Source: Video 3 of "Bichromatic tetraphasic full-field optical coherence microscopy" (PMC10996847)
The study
The authors build a label-free microscope that records light scattered back from a thin optical section of a sample, in two colour bands at once with no moving parts, and try it on cells, small animals, tissues and leaves.

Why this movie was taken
It is part of the demonstration on fall foliage. Leaves of different colours were collected in early November from sugar maple, beech and mulberry trees; small squares were placed in distilled water, held against glass by a metal washer, and imaged within 15 min. No dye or marker is used. Brightness is dynamic intensity, the part of the backscattered signal that fluctuates over time. Red is the 535-560 nm channel and green the 510-545 nm channel; yellow is where both overlap. The frames show a 3 x 3 grid of unlabelled panels; which leaf, region or depth each one shows is not stated. The printed clock runs from 1.3 to 20.9 s, about 0.4 s per movie frame. Scale bar 80 µm.

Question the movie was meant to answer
What fluctuating signal can be seen inside the leaves over seconds, where is it, and does it differ between the two colour channels?

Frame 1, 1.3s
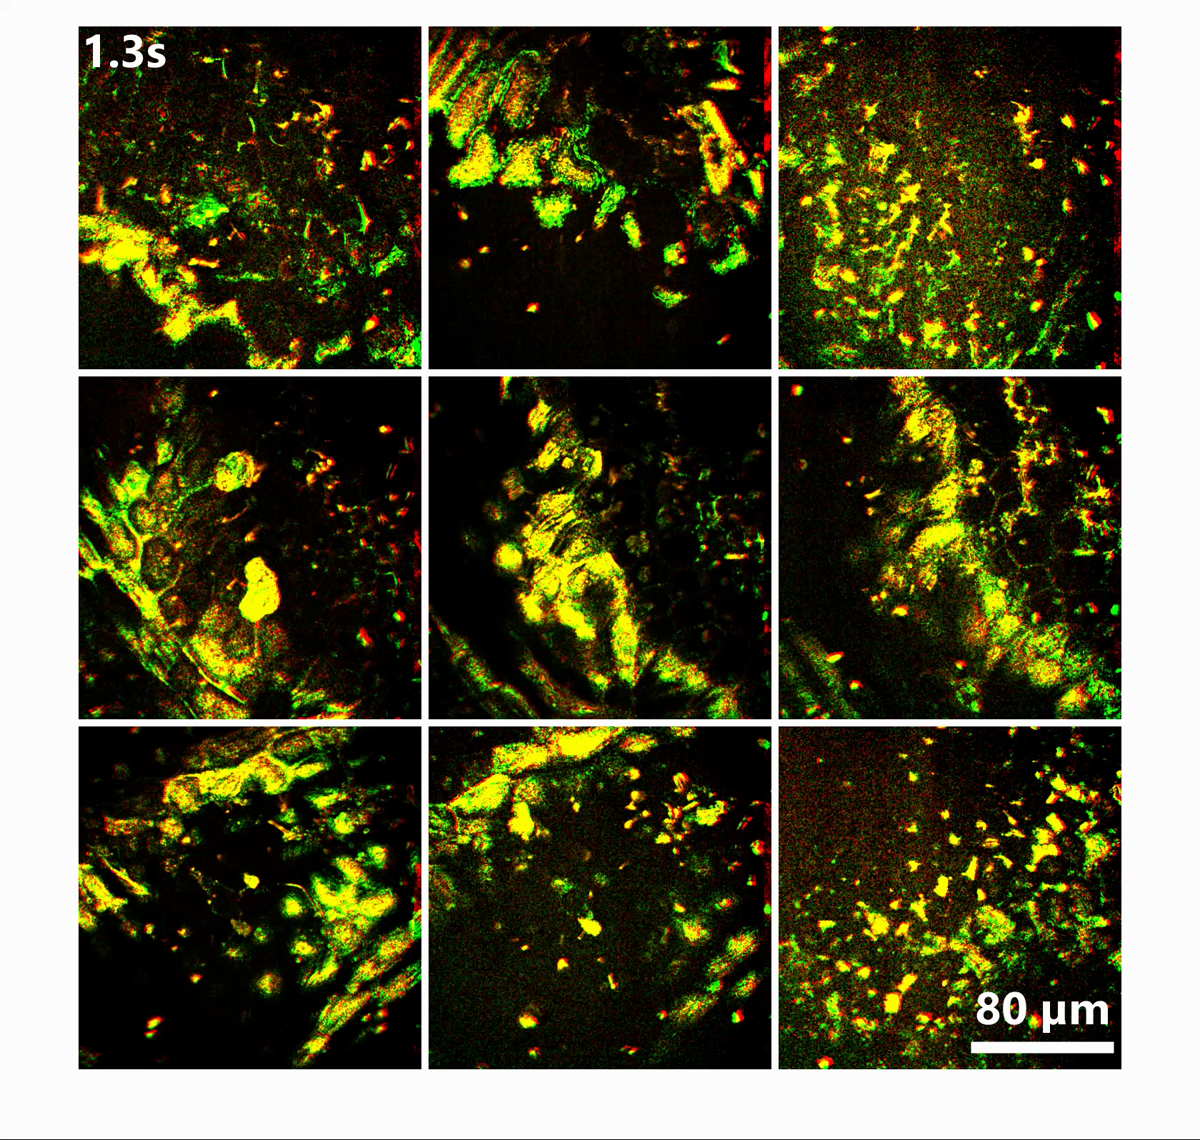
These are pieces of senescing autumn leaf, in which mesophyll cells normally surround a large vacuole with a thin layer of cytoplasm carrying chloroplasts, while veins supply water and export sugars and recovered nutrients. In senescing leaves generally, chloroplasts become gerontoplasts as thylakoids are dismantled and plastoglobules enlarge (PMC8760853), yet cells that are still alive can keep organelles moving by actin-myosin streaming. The experiment asks where scatterers move over seconds, without any label. Brownian jostling, water entering cut tissue and slight sample movement would also fluctuate, so the signal alone does not prove metabolism.

Activity is already very uneven. Some rounded, cell-sized bodies about 20-25 µm across have grainy interiors, as expected if many small scatterers move inside them, and thin bright lines between some probably mark peripheral cytoplasm or wall boundaries. Elongated bands may be vein-associated cells. Isolated specks of several micrometres could be plastids or other inclusions, but a set of them, mostly toward one margin, sits at the same places in all nine recordings. Those belong to the optics, not the leaves, so a bright speck need not be moving leaf material. Dark areas may be air space, quiet cells, or tissue outside the optical section.

Most strong structures fluctuate in both channels, as the overlapping bands would predict. Toward that margin the channels are offset by about 1 µm, which explains the paired fringes there and makes them no evidence for pigment differences. This single frame cannot show which way anything moves.

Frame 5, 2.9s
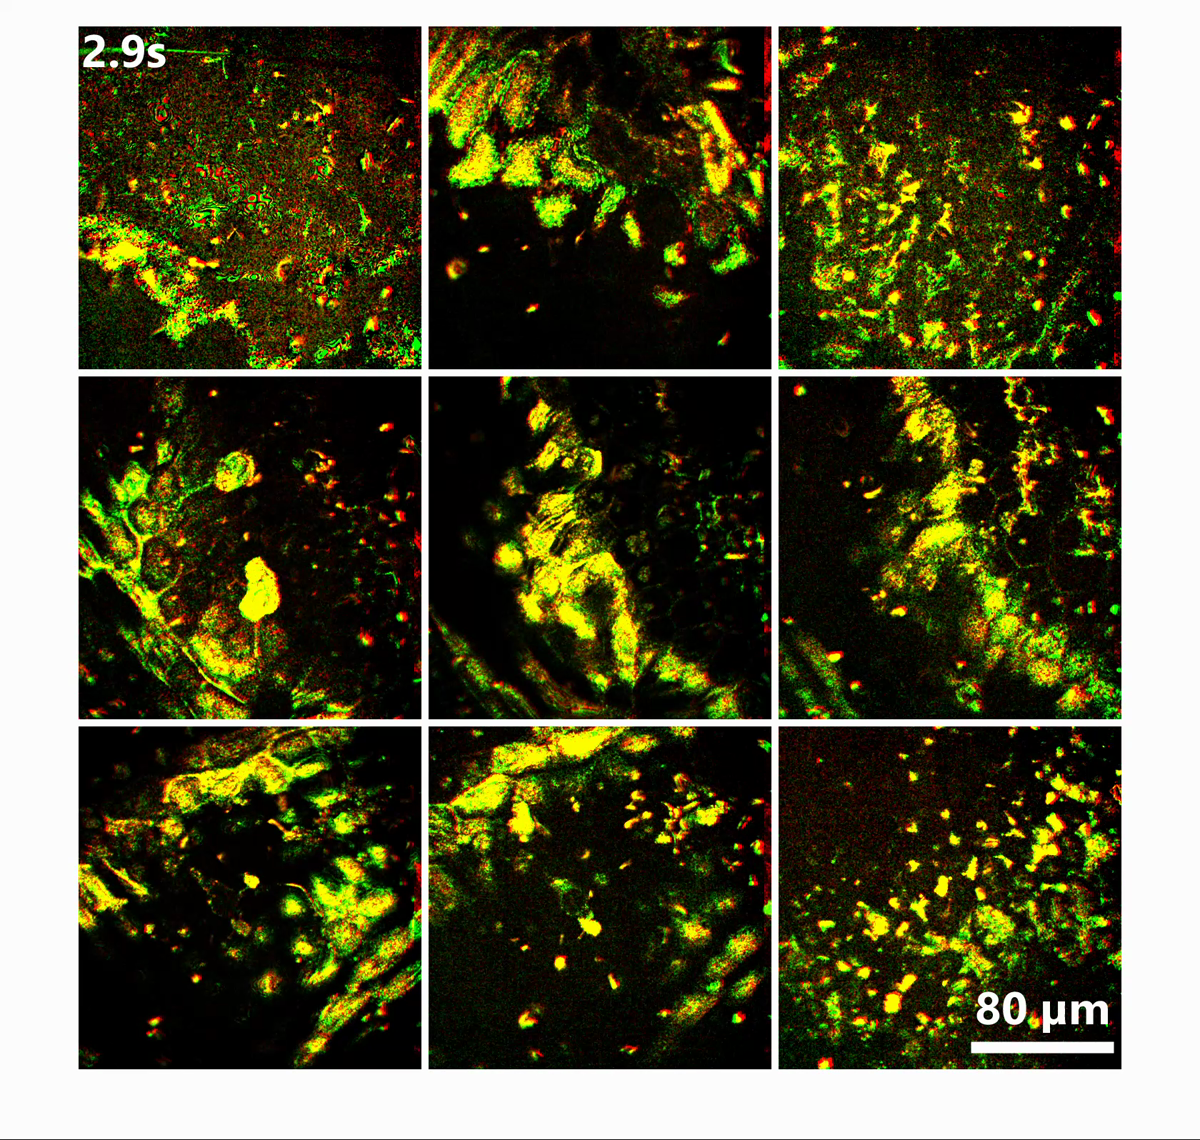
Most active compartments keep their positions and outlines over these 1.6 s while their grain keeps changing, so the scatterers are probably moving within cell-bounded spaces rather than travelling between cells. The rounded body beside the likely vein-associated bands, the thin strand running to it and the bright bean-shaped body all persist. That fits local cytoplasmic agitation or streaming in surviving cells, but also Brownian motion in dead ones, since no directed transport can be followed.

One small inclusion does change: in the second region it grows from a faint speck to a ring-like body roughly 10 µm across by about 1.7 s, and it stays. A plastid or vesicle may have drifted into the optical section, or its contents may have begun moving; swelling is less certain.

In the first region, ringed, grainy signal suddenly spreads through bright and quiet tissue alike at 2.9 s. Such a simultaneous change, confined to one recording, suggests a sample shift or interference disturbance, not a burst of cell activity.

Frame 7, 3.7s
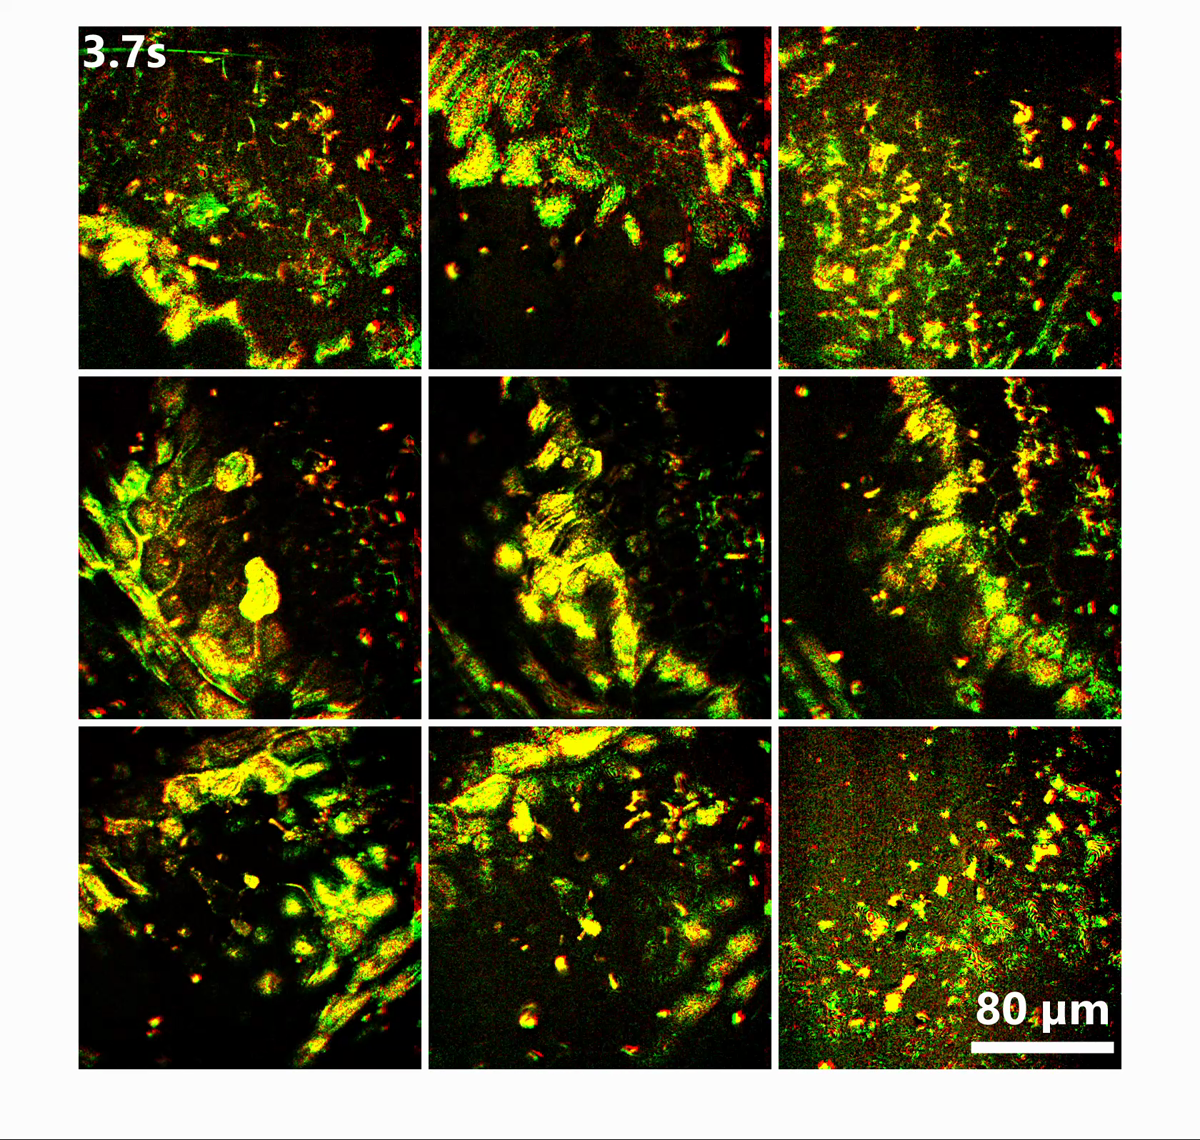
Most living or once-living compartments keep fluctuating in place. The bean-shaped body, its thin strand and the rounded cell near the likely vein hold their outlines, so their contents still appear to be agitated locally rather than passing between cells.

In the first region, the widespread grain fades over 0.8 s and the same bright cell row returns, which supports a passing mechanical or interference disturbance. The grainy, cell-sized patch above that row, about 25 µm long and more than twice as strong in the 510-545 nm channel, is uncovered again after the grain broke it into rings. It was already there at 1.3 s with the same channel bias, so nothing has newly switched on, and one patch cannot establish a pigment difference. Ringed grain then spreads across the last region at 3.7 s, around inclusions and quiet tissue alike, probably another small shift or pressure relaxation in that piece.

The ring-like inclusion in the second region has shrunk to a compact crescent. A reversible change fits a plastid or vesicle rotating or drifting through focus better than swelling, though sample movement could do the same. Below the cells of that region, a grainy body near the margin has already lost about a third of its bright area, while its neighbours change much less.

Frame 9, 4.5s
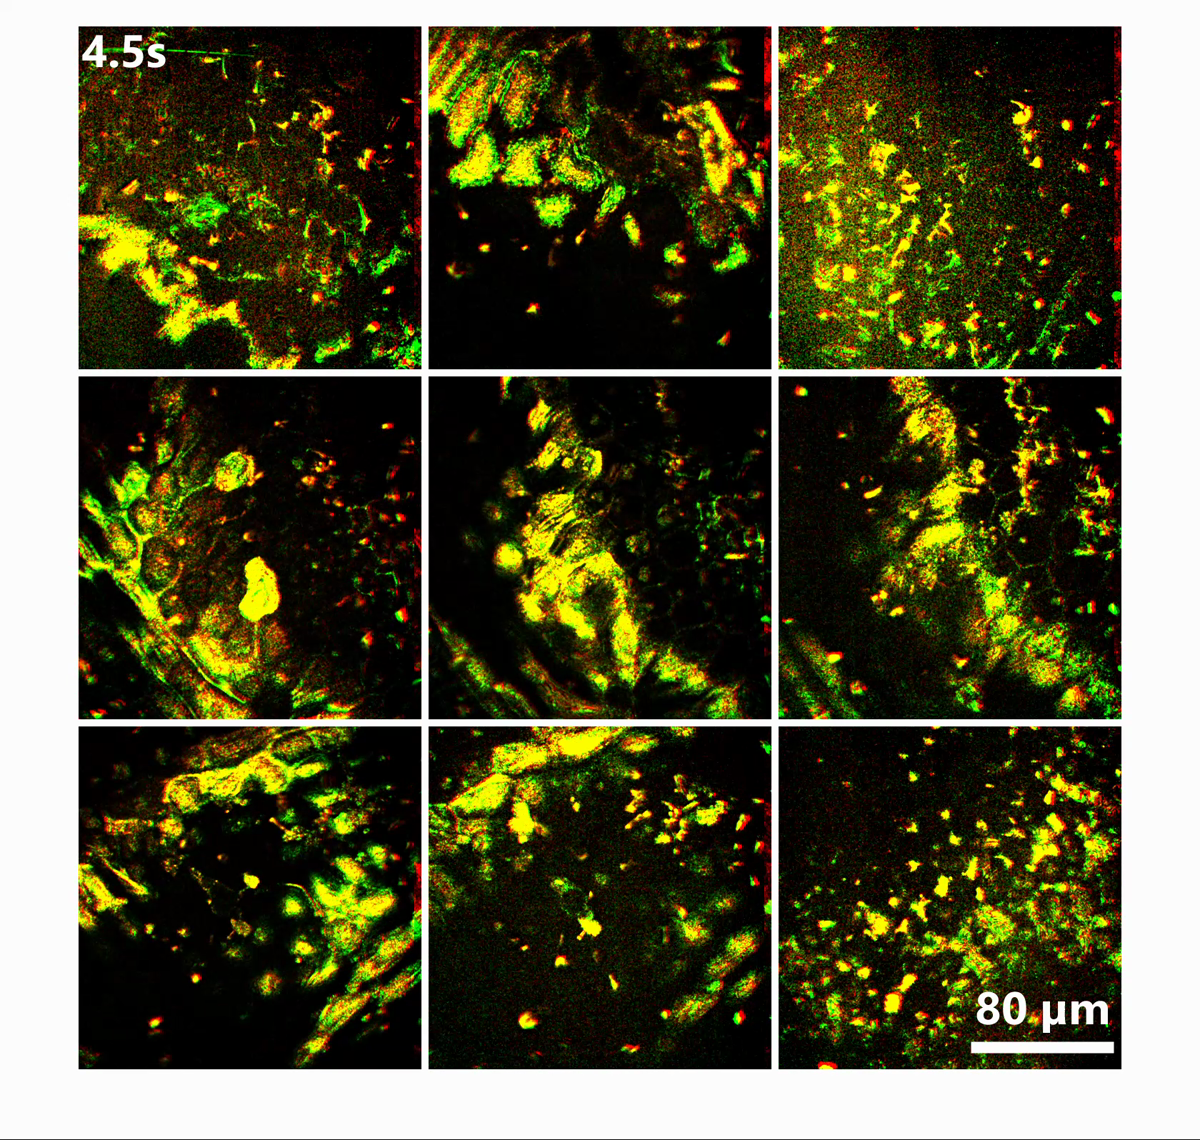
Compact inclusions in the last region keep fluctuating in place while the ringed grain around them clears, mostly by 4.1 s and further by 4.5 s. Their persistence supports a brief mechanical or interference disturbance that settled, rather than cells switching activity off. Grainy patches remain on one side of that tissue, so some local agitation probably continues there, though residual settling could add to it. In the second region, weaker grain between the elongated, side-by-side cells also fades, leaving their fluctuating contents better separated.

Other cells show where motion is scarce. Beside the bright tissue in the middle row, faint polygonal outlines about 20-25 µm across enclose quiet interiors. They fit thin peripheral cytoplasm around a large vacuole, but slight movement of the walls could look the same.

The cell-sized patch in the first region persists, still stronger at 510-545 nm, so it is not a momentary flicker. In the third region, branched patches thin as diffuse grain rises, without traceable transport.

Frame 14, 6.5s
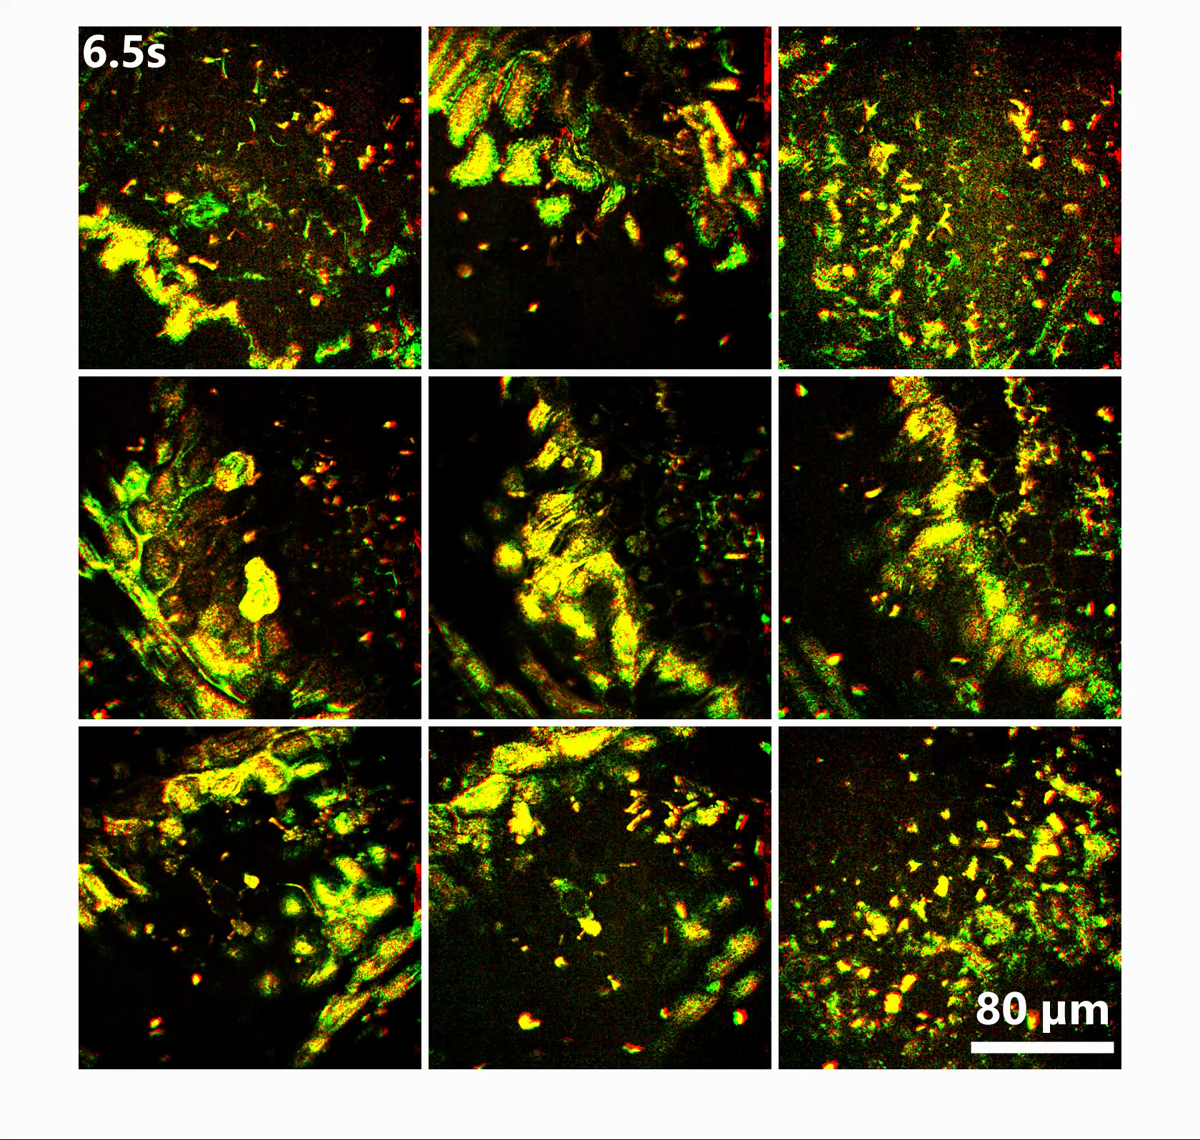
Small inclusions are being jostled or shifted within their spaces, while the cells around them stay put. Beside the bright tissue in the middle row's last region, an elongated inclusion about 10 µm long tilts by some 15 degrees into a crescent at 5.7 to 6.1 s and is back by 6.5 s, without travelling. A plastid or crystal wobbling in fluid would do this. However, the tilt peaks just as ringed grain passes through that same piece of tissue, so a brief shift of the whole sample is at least as likely as movement of the inclusion by itself.

In the same region, the polygonal cell outlines persist around quiet interiors, supporting a mobile rim around a large vacuole, though wall vibration remains possible.

In the third region, the diffuse grain mostly clears by 5.3 s and the branched patches return in place, so their earlier thinning was masking, not a loss of activity.

Some signal is truly being lost elsewhere. In the second region a grainy body below the cells, shrinking since about 3.3 s, is almost gone by 6.1 s, and its nearest neighbour is slowly dimming. No burst of grain hides them, so they may be leaving the optical section or their contents may be slowing. The first region's patch remains stronger at 510-545 nm, but has begun to dim.

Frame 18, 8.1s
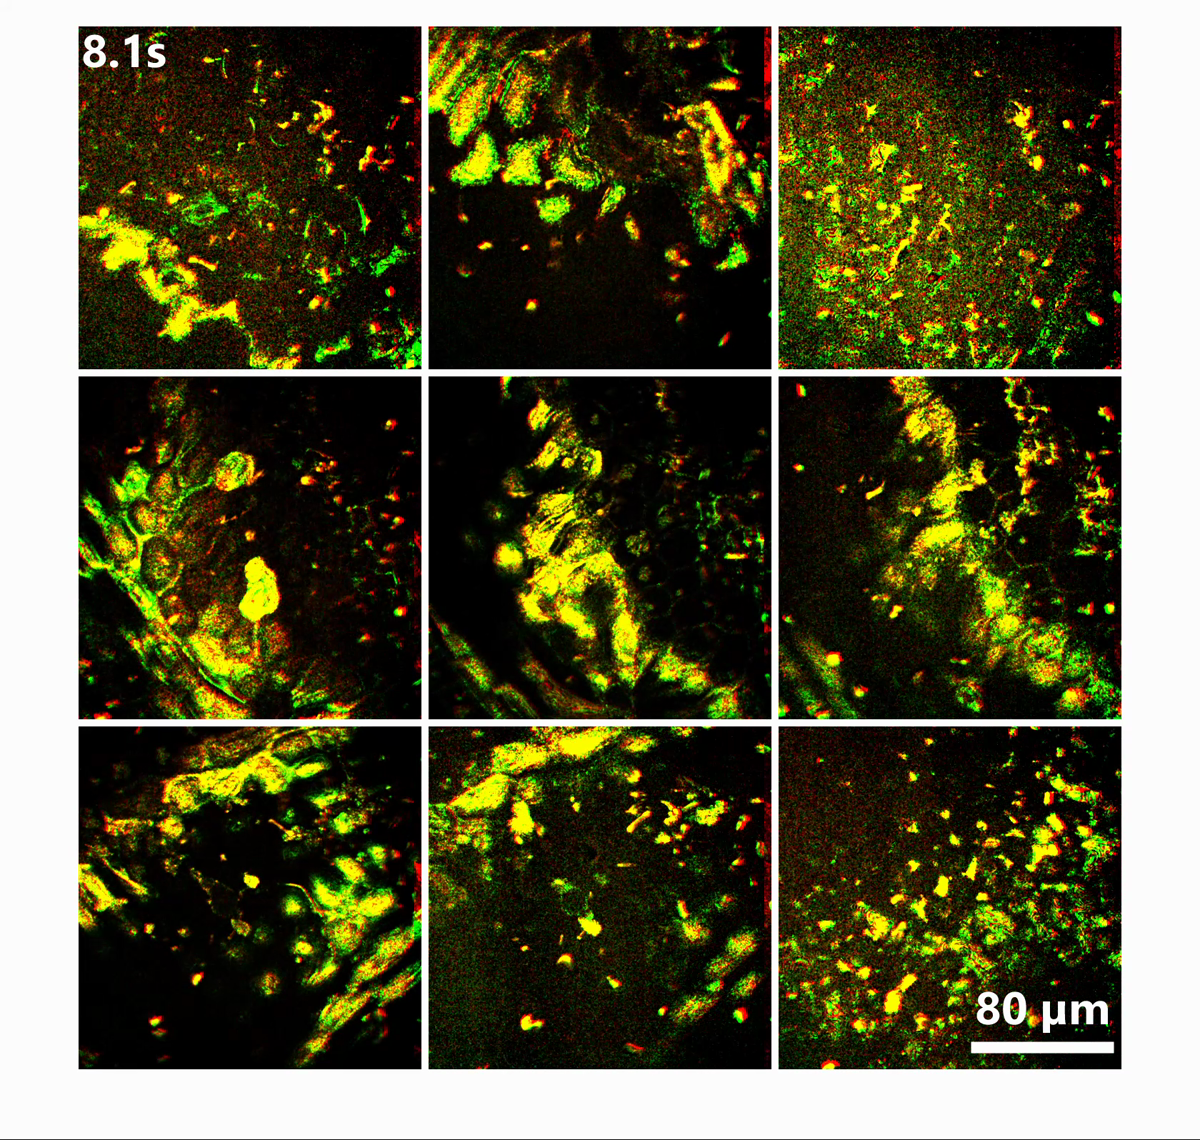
Inclusions keep shifting locally within the tissue. In the middle row's last region, ringed grain at 7.3 to 7.7 s, probably another sample shift, mostly clears by 8.1 s. A compact body roughly 9 µm long at the edge of the active tissue has been there since the start, but has turned by some 40 degrees since about 6.1 s and now keeps that new angle through the grain. That lasting turn of one body, while its surroundings stay in register, fits a plastid or crystal settling or rotating in fluid better than a passing shift, though motion through focus could alter its outline too. The neighbouring elongated inclusion is slightly tilted again but has not travelled.

The polygonal cell outlines nearby remain about as strong and continuous at 8.1 s as before, so their edges keep fluctuating and only the contrast against the passing grain changes.

In the bottom row's middle region, the dotted ring about 15 µm across beside the bright body also persists, marking the rim of a rounded compartment with small scatterers around it. In the second region, a second grainy body below the cells is down to about half its bright area, so loss there is spreading slowly from body to body. In the third region, grain at 8.1 s hides the branched patches; this is probably masking, as before.

